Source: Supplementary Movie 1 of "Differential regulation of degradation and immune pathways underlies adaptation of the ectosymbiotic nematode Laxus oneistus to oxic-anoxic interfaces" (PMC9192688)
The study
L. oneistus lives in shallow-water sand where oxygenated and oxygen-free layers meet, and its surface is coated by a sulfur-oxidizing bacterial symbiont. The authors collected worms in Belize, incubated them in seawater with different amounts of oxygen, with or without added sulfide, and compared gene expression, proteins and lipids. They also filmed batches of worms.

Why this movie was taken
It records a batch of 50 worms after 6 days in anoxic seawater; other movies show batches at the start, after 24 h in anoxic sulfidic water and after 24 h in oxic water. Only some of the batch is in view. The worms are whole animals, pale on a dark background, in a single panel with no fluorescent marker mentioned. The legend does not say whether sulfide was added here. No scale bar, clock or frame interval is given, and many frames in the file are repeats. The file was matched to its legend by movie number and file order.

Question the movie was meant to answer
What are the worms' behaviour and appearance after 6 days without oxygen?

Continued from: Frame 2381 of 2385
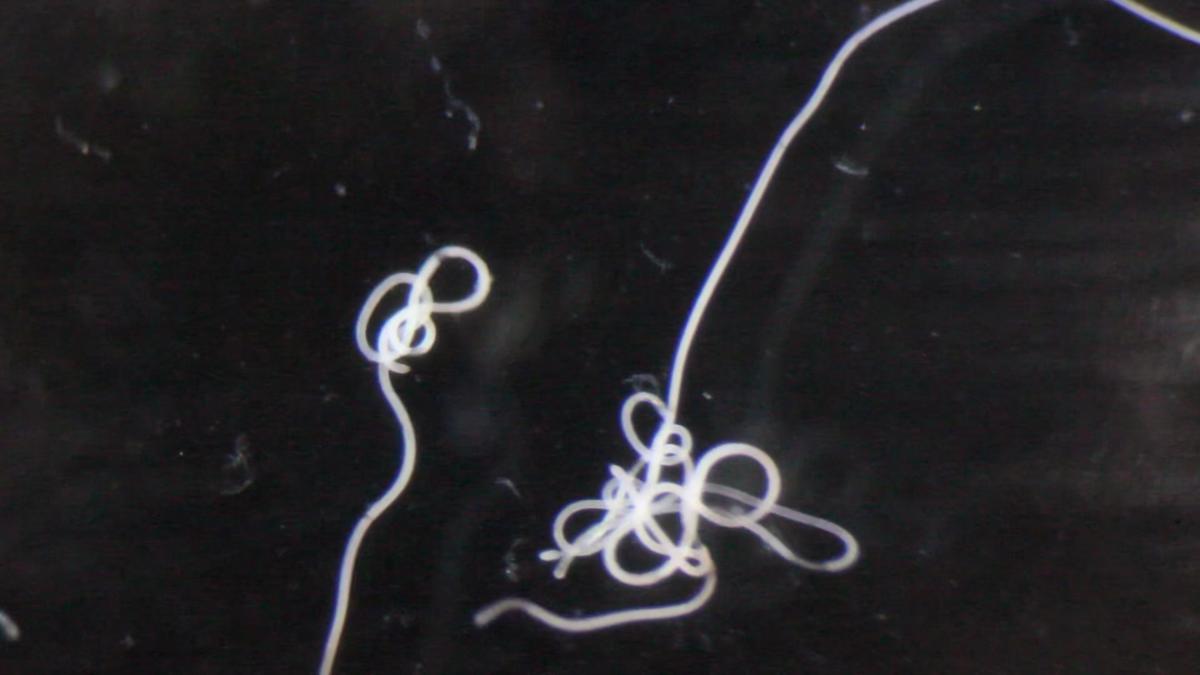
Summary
*Laxus oneistus* bends by contracting longitudinal muscle on one side against pressurised body fluid and an elastic cuticle, while its skin carries a coat of sulfur-oxidizing bacteria. After six days without oxygen, the worms in view still moved throughout the recording (frames 1–2381; no real-time scale is given). By frame 86 they were opening loops and sweeping free ends independently, so motor nerves and muscle probably still had ATP, presumably from anaerobic metabolism. The central knot split by frame 556, partly rejoined by 656 and parted again by 761, so gathering was loose and reversible. One worm kept part of its body coiled from about 761 to at least 1145 while its free end probed. The picture then freezes and jumps (about 1153–1173), and the coil is looser afterwards, so its loosening was not recorded. The coil packed tightly again within 2036–2336, then reopened by 2381. Neighbours meanwhile coiled, extended, crossed and withdrew out of step with one another. Between sampled frames, the fraction of worm outline that shifted stayed near 0.3 for the first half and was about 0.23–0.28 later. Movement therefore did not stop; the small dip could reflect which worms remained in view. Most surfaces stayed bright, consistent with a retained coat, though short dark breaks recurred on several bodies.

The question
After six days of anoxia, the visible worms are alive, mobile and structurally intact. They coil, uncoil, reach and withdraw (frames 1, 601, 971, 1636, 2381), gather in loose tangles, and remain mostly white with smooth outlines and local dark or grey stretches. Coiling around itself or neighbours with the anterior end protruding is this species' known touch-seeking behaviour out of the sand [PMC3294214], so this normal behaviour persists. In the companion movies, worms at the start and after a day in oxic water mostly sit in one dense ball with ends waving out, whereas worms after a day in anoxic sulfidic water form a looser tangle. The tangles here are also loose, but only a few worms are in view at higher magnification, so looser gathering is a hint, not a result. Part of the batch is out of view, so survival among all 50 is unknown. Unknown timing and different magnification and lighting prevent judging slowing or paling. Brightness cannot show symbiont viability or sulfur content, and whether sulfide was present is unstated.

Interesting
1. One worm held a coil while its other end explored (frames 971, 1636). This fits the species' habit of anchoring by touch with its anterior end free, and could use regional motor control or low-cost muscle tone, though interlocked loops might hold passively. The pattern is clear; the mechanism is uncertain. Test by tracking curvature in single worms with and without oxygen, then relaxing the muscle with drugs.

2. Some ends have a slender grey neck behind a brighter tip and an abrupt step to thicker, whiter body (frames 1336, 1849, 2336). I am fairly sure these are normal bare heads, because the coat is known to start sharply behind the anterior zone [PMC3294214] and similar ends appear after one day in anoxic sulfidic water. Short dark breaks elsewhere also stayed with bodies through bending (frames 601, 1216, 1636); these could be symbiont gaps or host anatomy, and their cause is unknown. Test by imaging the same worms before and after anoxia, with symbiont FISH, electron microscopy and sulfur Raman mapping.

3. Worms repeatedly touched, or at least overlapped, and separated (frames 601–761, 971–1026, about 1297), with ends reaching both ways around 1901–1961. Touch-seeking is known in this species, but a preference for a neighbour over the worm's own body is not shown, and chance entanglement or overlap in depth could explain some meetings. Test by comparing encounter rates with simulated random movement, and by offering worms, symbiont-free worms or inert threads.

